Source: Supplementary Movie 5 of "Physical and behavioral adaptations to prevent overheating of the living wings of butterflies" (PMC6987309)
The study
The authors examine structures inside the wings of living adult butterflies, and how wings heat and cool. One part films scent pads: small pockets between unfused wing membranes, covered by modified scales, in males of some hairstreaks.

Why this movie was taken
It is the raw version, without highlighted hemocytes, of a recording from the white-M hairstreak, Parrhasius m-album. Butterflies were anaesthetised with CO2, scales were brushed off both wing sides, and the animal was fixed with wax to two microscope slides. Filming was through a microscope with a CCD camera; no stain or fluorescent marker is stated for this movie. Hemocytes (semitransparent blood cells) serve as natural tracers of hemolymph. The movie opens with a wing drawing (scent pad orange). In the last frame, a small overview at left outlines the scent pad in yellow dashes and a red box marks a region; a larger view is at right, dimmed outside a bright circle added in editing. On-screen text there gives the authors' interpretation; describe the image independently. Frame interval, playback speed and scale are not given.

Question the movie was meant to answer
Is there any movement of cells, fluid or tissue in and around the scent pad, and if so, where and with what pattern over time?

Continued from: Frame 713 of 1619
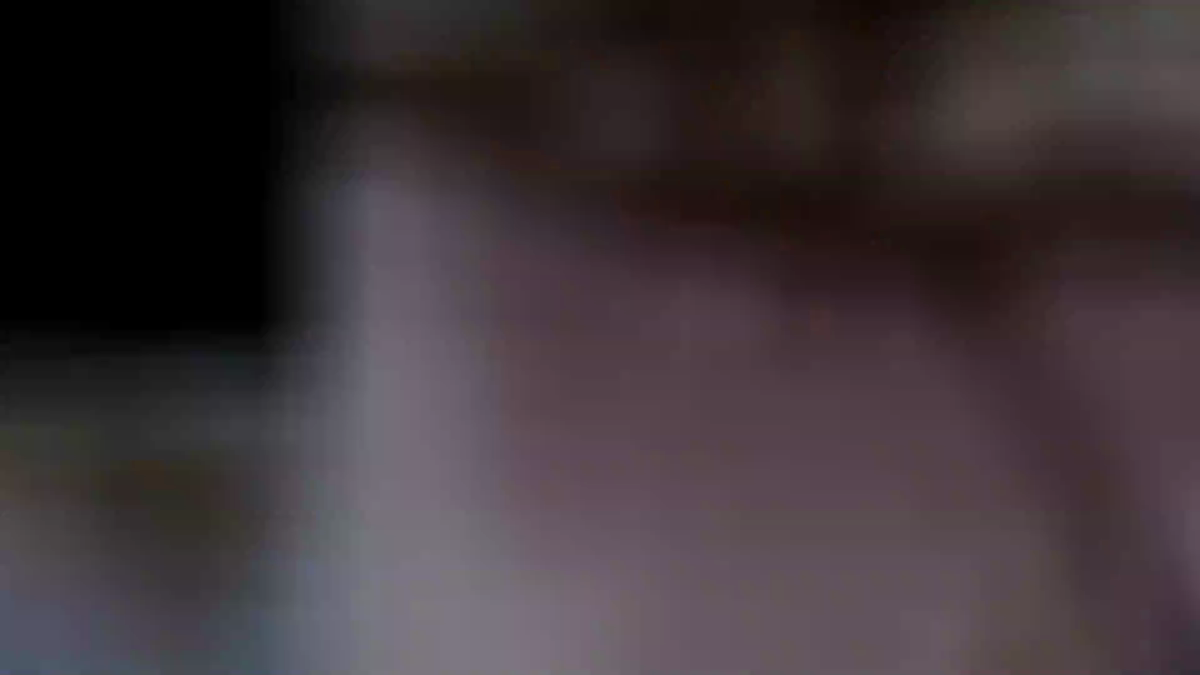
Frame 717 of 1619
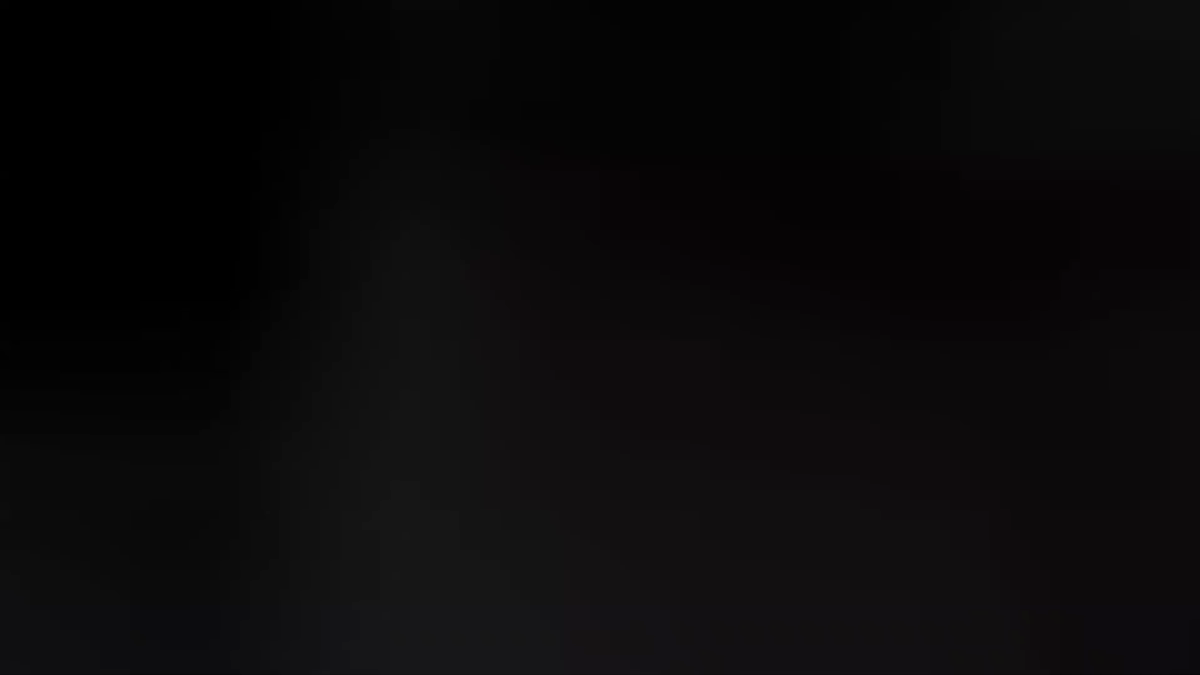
The scent pad and its veins have passed out of view as the edited fade reaches near black, so this interval says nothing about hemocytes, hemolymph or the pocket wall. Vein, pad and clear membrane darken together within a few frames, far too uniformly for tissue losing fluid or changing transparency. The oblique branch vanishes only because the fade has swallowed its contrast, and the stepped bands left around the dark main vein are brightness levels in a nearly black image, as in the earlier fade-in, not membrane layers.

The first view therefore closes with perfusion shown but its drive unknown: hemocytes moved one way through a pad whose outline stayed still. A view of the pad's outer, rear edge would be the most telling next, because the cells were heading there and an outlet or a pump should show itself by tissue movement.

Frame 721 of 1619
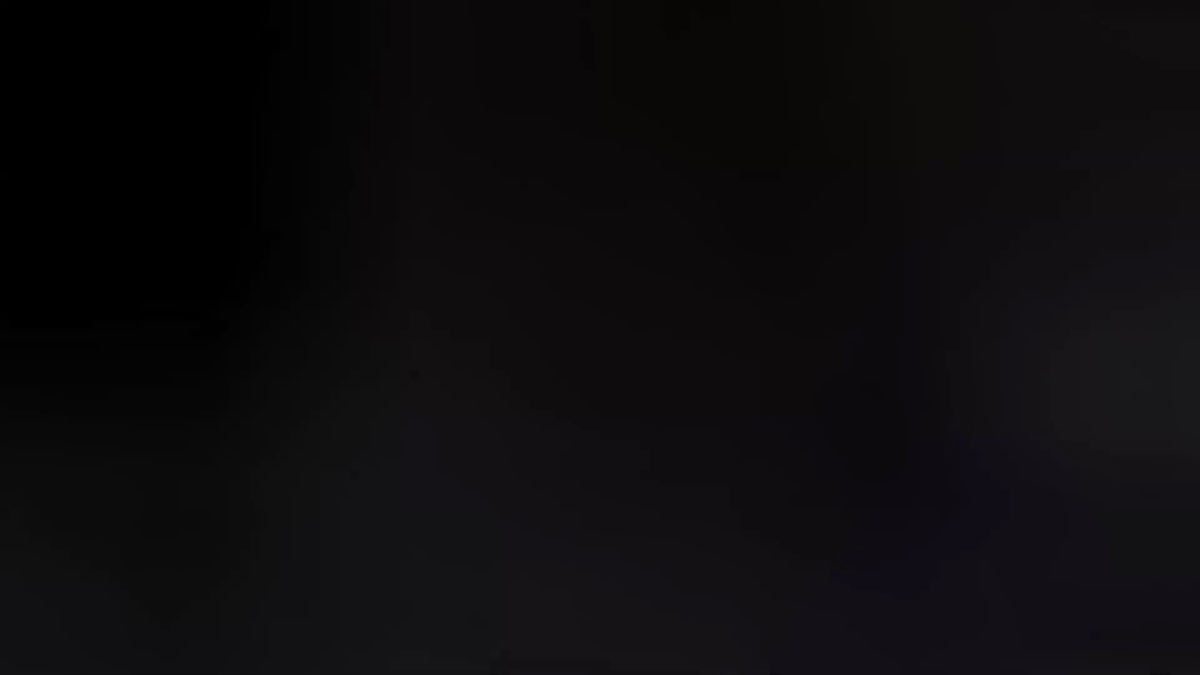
The scent pad's cells and hemolymph are unreadable for the moment, but the wing is probably coming back in a second view. The pattern of paler and darker areas has been replaced within a few frames: the dark main vein no longer shows, and a pale patch stands where fairly even tissue had been. Living membrane could not rearrange this way so quickly at near-black brightness, so this is an edited change of scene, not the pocket refilling or a vein clearing.

The pale patch may be thin, bare membrane passing more light and the darker areas veins, scales or thicker pad, but no vein wall, pad margin or hemocyte can be resolved to confirm that. The stepped bands are again brightness levels in a dim fade. The flow seen in the first view can be followed further only if the new field includes the place the hemocytes were heading for.

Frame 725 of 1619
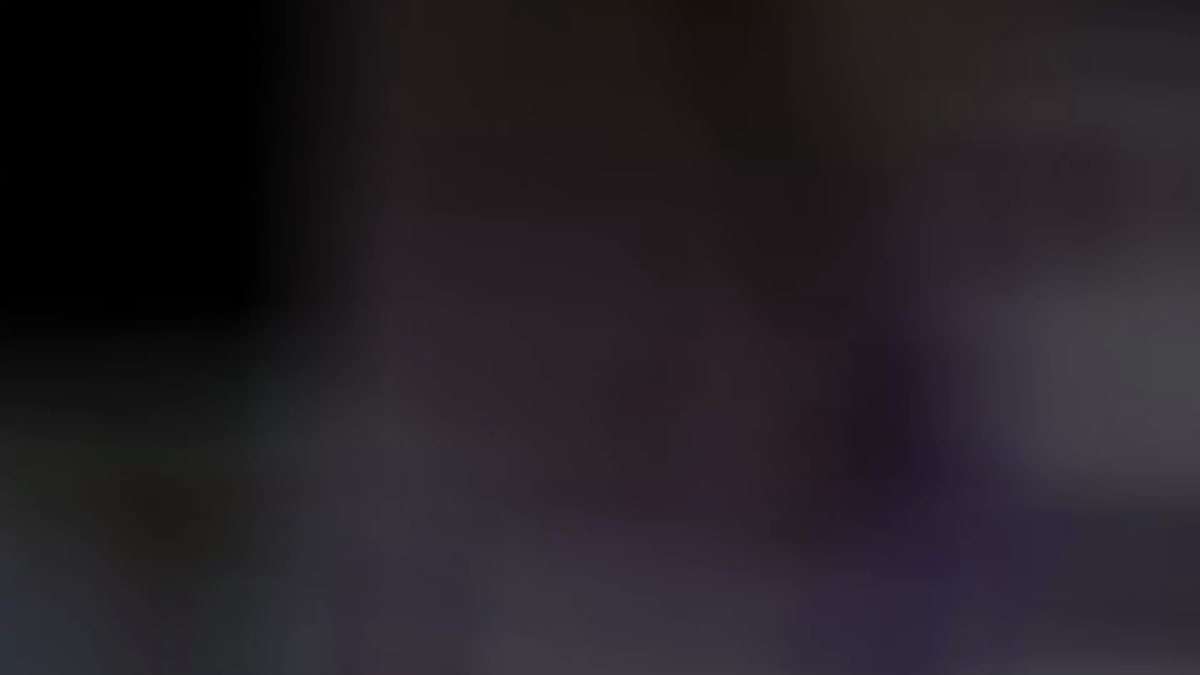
The scent pad's cells and hemolymph can't be read yet in this second view, because the wing is only brightening through the edited fade. The pale patch and the darker strip beside it keep their places as both brighten, which supports real differences in how the specimen passes light, such as thin membrane beside a vein, thicker pad or remaining scales. The stepped bands have smoothed away, as in the first fade-in, so they were not tissue layers.

The sharply bounded black corner stays black while everything around it brightens, so it is probably blank background beside the overview rather than a dense vein or opaque tissue. No pad margin, vein wall or hemocyte can be resolved, so this interval shows neither flow nor stillness and adds nothing to the stream seen in the first view.

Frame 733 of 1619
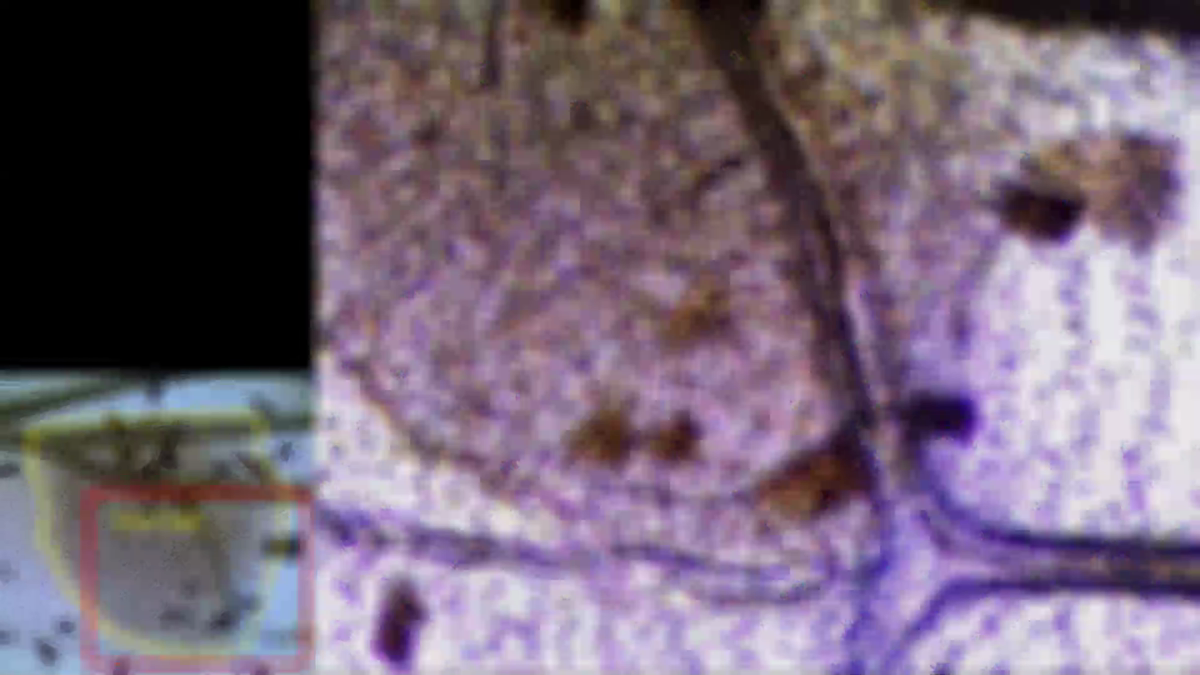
The scent pad's lower, outer part is now in closer view, where the oblique branch leaves the pocket and meets other veins. The hemocytes of the first view were heading this way, so it is a likely outlet. The overview's box confirms the site. The pad ends at a curved margin, with denser speckled tissue inside and clear membrane outside. The pale patch seen during the fade is that bare membrane, and the black corner is indeed blank background.

At the junction the veins show paired dark walls around a paler interior, which strengthens the case for open tubes. Higher up, the oblique branch is darker, with fine lines along it that could be thickened walls or an enclosed trachea. Dots in rows across the clear membrane fit scale sockets. The brown clumps in and around the pad are probably remaining scales, being far larger than the sockets, though pigmented tissue is possible.

Everything sharpened together with the fade, so this interval itself shows neither hemocyte movement nor a pad-to-vein opening.

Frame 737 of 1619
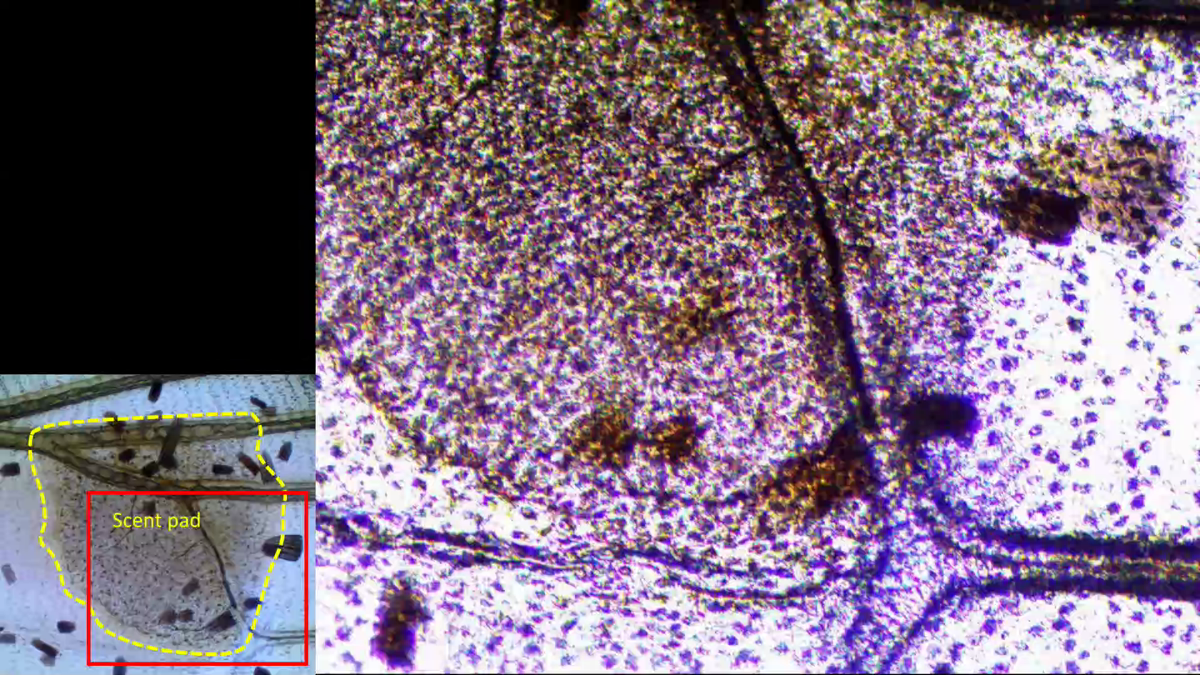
The scent pad shows no movement in these few frames: its margin, the junction and the scales keep their places, and the sudden sharpness is the video resolving after the fade. The interval is far too short to follow a slowly drifting hemocyte.

The air supply is clearer. What I called the oblique vein is mostly a narrow dark line, and a fine side thread leaves it into the pad, so it is probably a trachea branching into the pocket. Any vein around it has much fainter walls there than the paired walls at the junction. The vein may therefore lose its tubular form and open into the pad, which would let hemolymph bathe the tissue directly. The first view, with hemocytes spread across the whole pocket rather than held to one tube, fits that.

Dots are far denser in the pad than in the clear membrane, as expected if its modified scales sit in crowded sockets. The brown clumps match elongated scales in the overview, so pigmented tissue is now unlikely.

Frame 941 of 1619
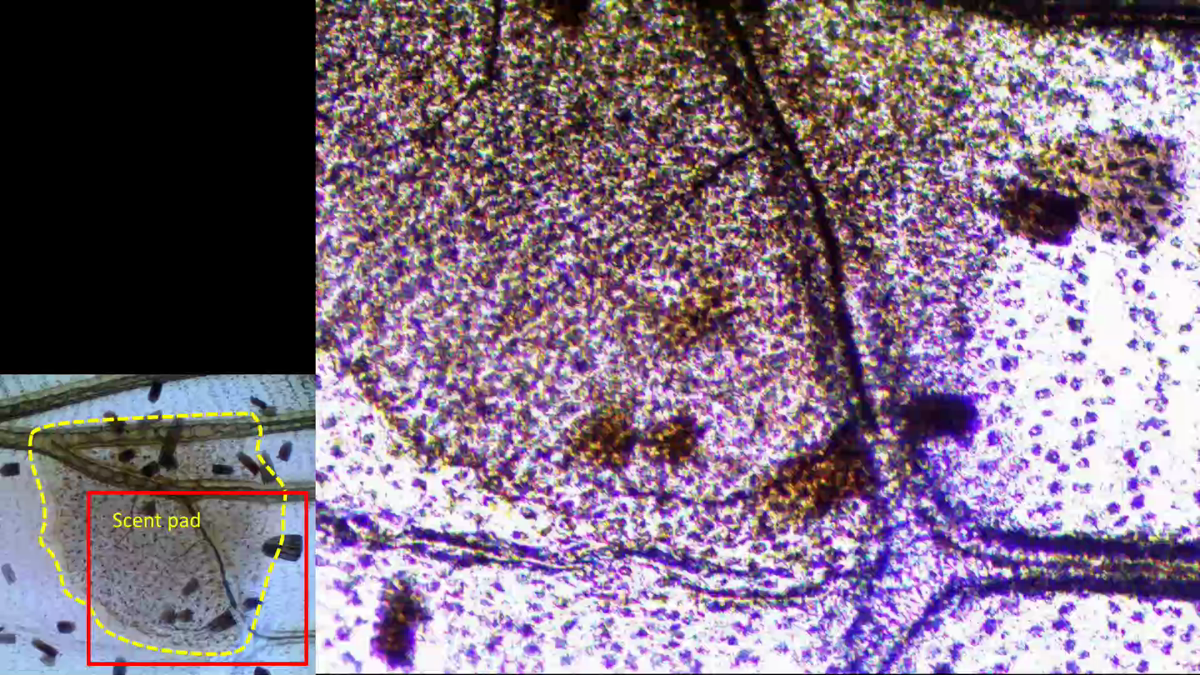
The vein junction at the pad's outer corner beats like a small pump. Its wall texture shifts and returns about nine times in this interval, once every 23 frames or so, in a steady rhythm. The pulsation fills the widened, triangular junction, reaches a short way up beside the trachea and weakly into the two veins that join there, but it is absent from the pad and the clear membrane. A beat so local points to contractile tissue at the junction itself rather than the whole wing shaking. Fine parallel streaks cross the junction and could be muscle strands or wall folds.

Hemolymph meanwhile flows toward it: hemocytes in the pocket drift outward and rearward, as in the first view. Some run in a pale channel on the outer side of the trachea, away from the main pocket. The pad margin, scales and sockets stay fixed.

The trachea's width does not visibly change. In other Lepidoptera, tracheal volume changes help drive wing hemolymph back and forth (PMC8444497), but nothing like that shows here. On the pocket side of the trachea a fainter, broader band runs parallel to it, with a second line near its upper end. The trachea probably lies within a wider, thin-walled channel that is open to, or continuous with, the pad.

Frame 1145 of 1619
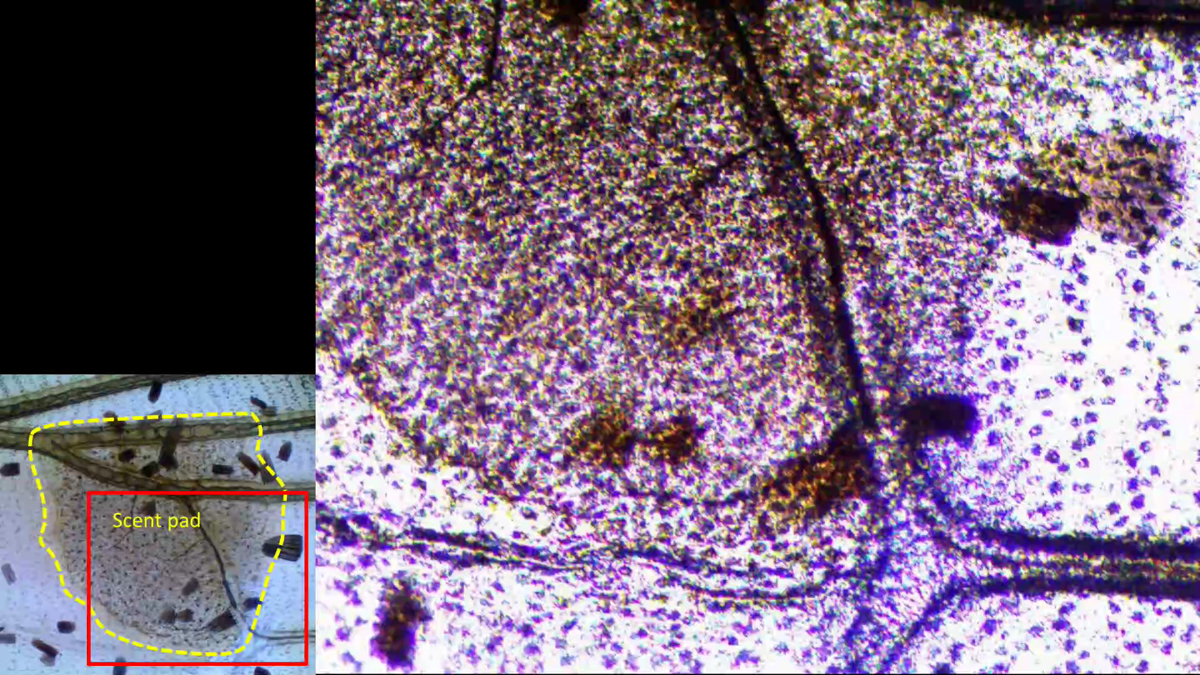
The junction keeps beating at the same pace, about nine more times in this interval, and hemocytes keep converging on it through the pad. A regular beat at the pocket's exit, with a stream running toward it, is what a suction pump would produce: tissue there would draw hemolymph through the pad and pass it on into the veins beyond. The wax-fixed wing is steady enough for this to be tissue movement and not drift, since the pad margin, trachea and scales stay put while the junction pulses.

In the version of this recording with marked hemocytes, one cell is marked leaving along the outgoing vein, away from the pad, in several small advances. That supports the junction as an outlet, although a single cell is little evidence and I can't separate it from the texture in this raw version.

The second parallel line on the pocket side of the trachea keeps its contrast throughout, so it is a fixed fold or channel wall and takes no visible part in the beat. The passing cells run on the trachea's other side. How much of the pull comes from this junction and how much from the thorax is still open.

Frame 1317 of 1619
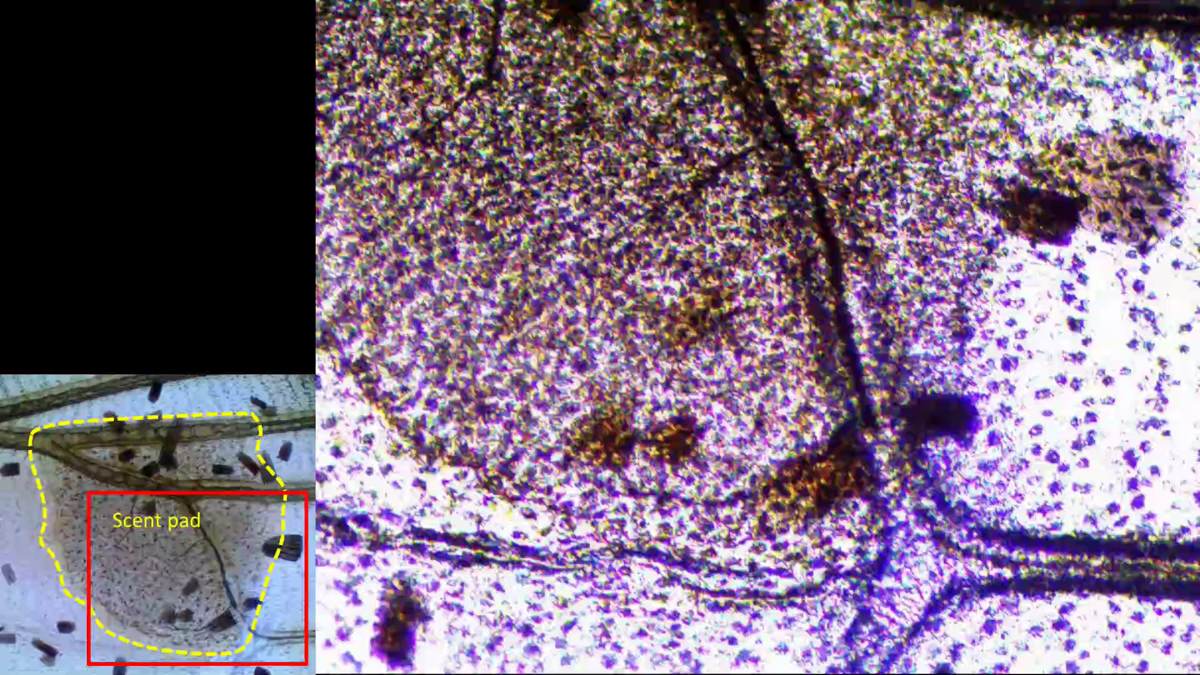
A hemocyte can be followed running down the outer side of the trachea toward the beating junction, taking about one and a half beats for the stretch and then lingering near the exit. Other cells follow the same pale channel, so the strip beside the trachea is a drain for the pad as well as the course of its air tube. In the pocket, cells still drift outward and rearward.

The junction beats about seven times in this interval at an unchanged pace. The rhythm has now held through this whole view, which suits a pump running on its own steady cycle, even under CO2 anaesthesia.

The flickering beside the trachea therefore has two sources: near the junction it follows the beat, and higher up it comes from cells passing in the channel. The line on the pocket side of the trachea does not move, and the trachea neither widens nor shifts. Whether each cell steps in time with the beat is less clear. Averaged over this view, marked cells show a faint speed ripple with the pump's period, only a few percent, so the pad probably smooths most of each stroke.

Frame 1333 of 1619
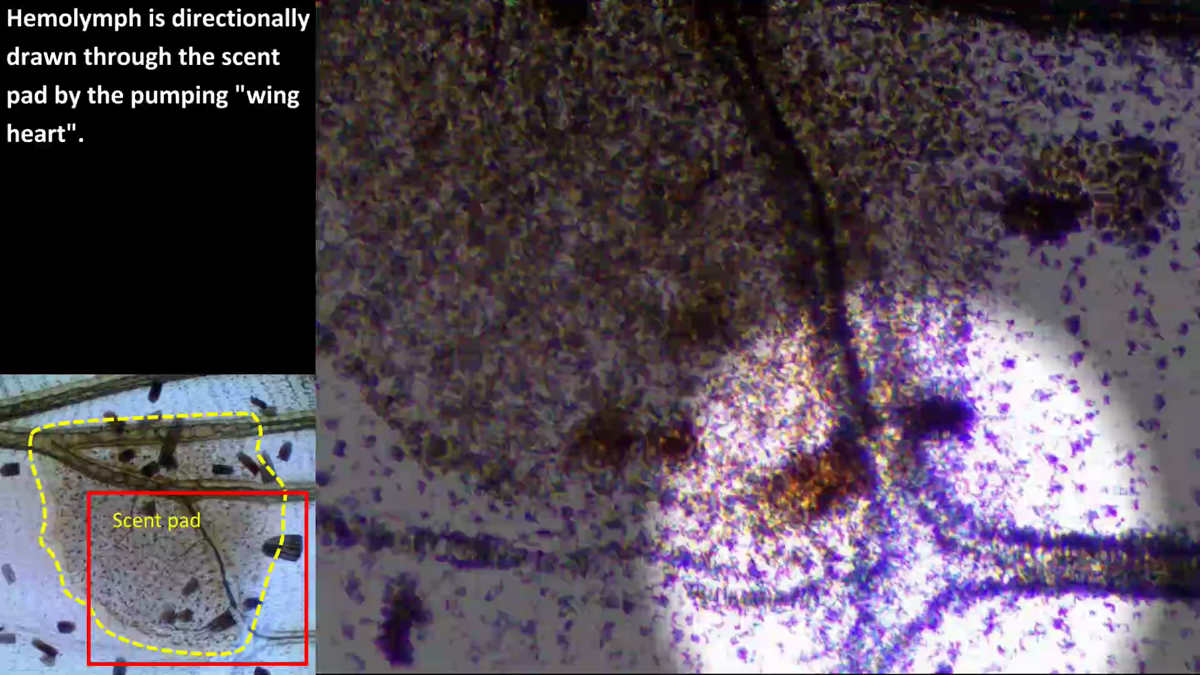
The pad's beating outer exit, where the trachea meets the vein junction, now becomes the focus. The dimming and bright circle were added in editing. The interval is shorter than one beat and contains a cut, so it cannot itself show a stroke or a moving hemocyte. The caption's pumping "wing heart" is the authors' interpretation. The beat already seen at this junction, with hemocytes streaming toward it, agrees with it.

The trachea seems to thicken, and the fine lines inside the outgoing vein merge into a grainy band. Both changes come at once with a general softening at the cut, which also alters the look of the stray scales, so neither vessel has dilated. The clip that follows is probably filmed at a slightly different focus.

In other insects, the wing's pulsatile organs sit in the thorax (PMC10036482), so a pump here is an unusual local one. If it works by suction, its tissue should contract and relax, and hemocytes should pass from the pad into the junction rather than back out of it.

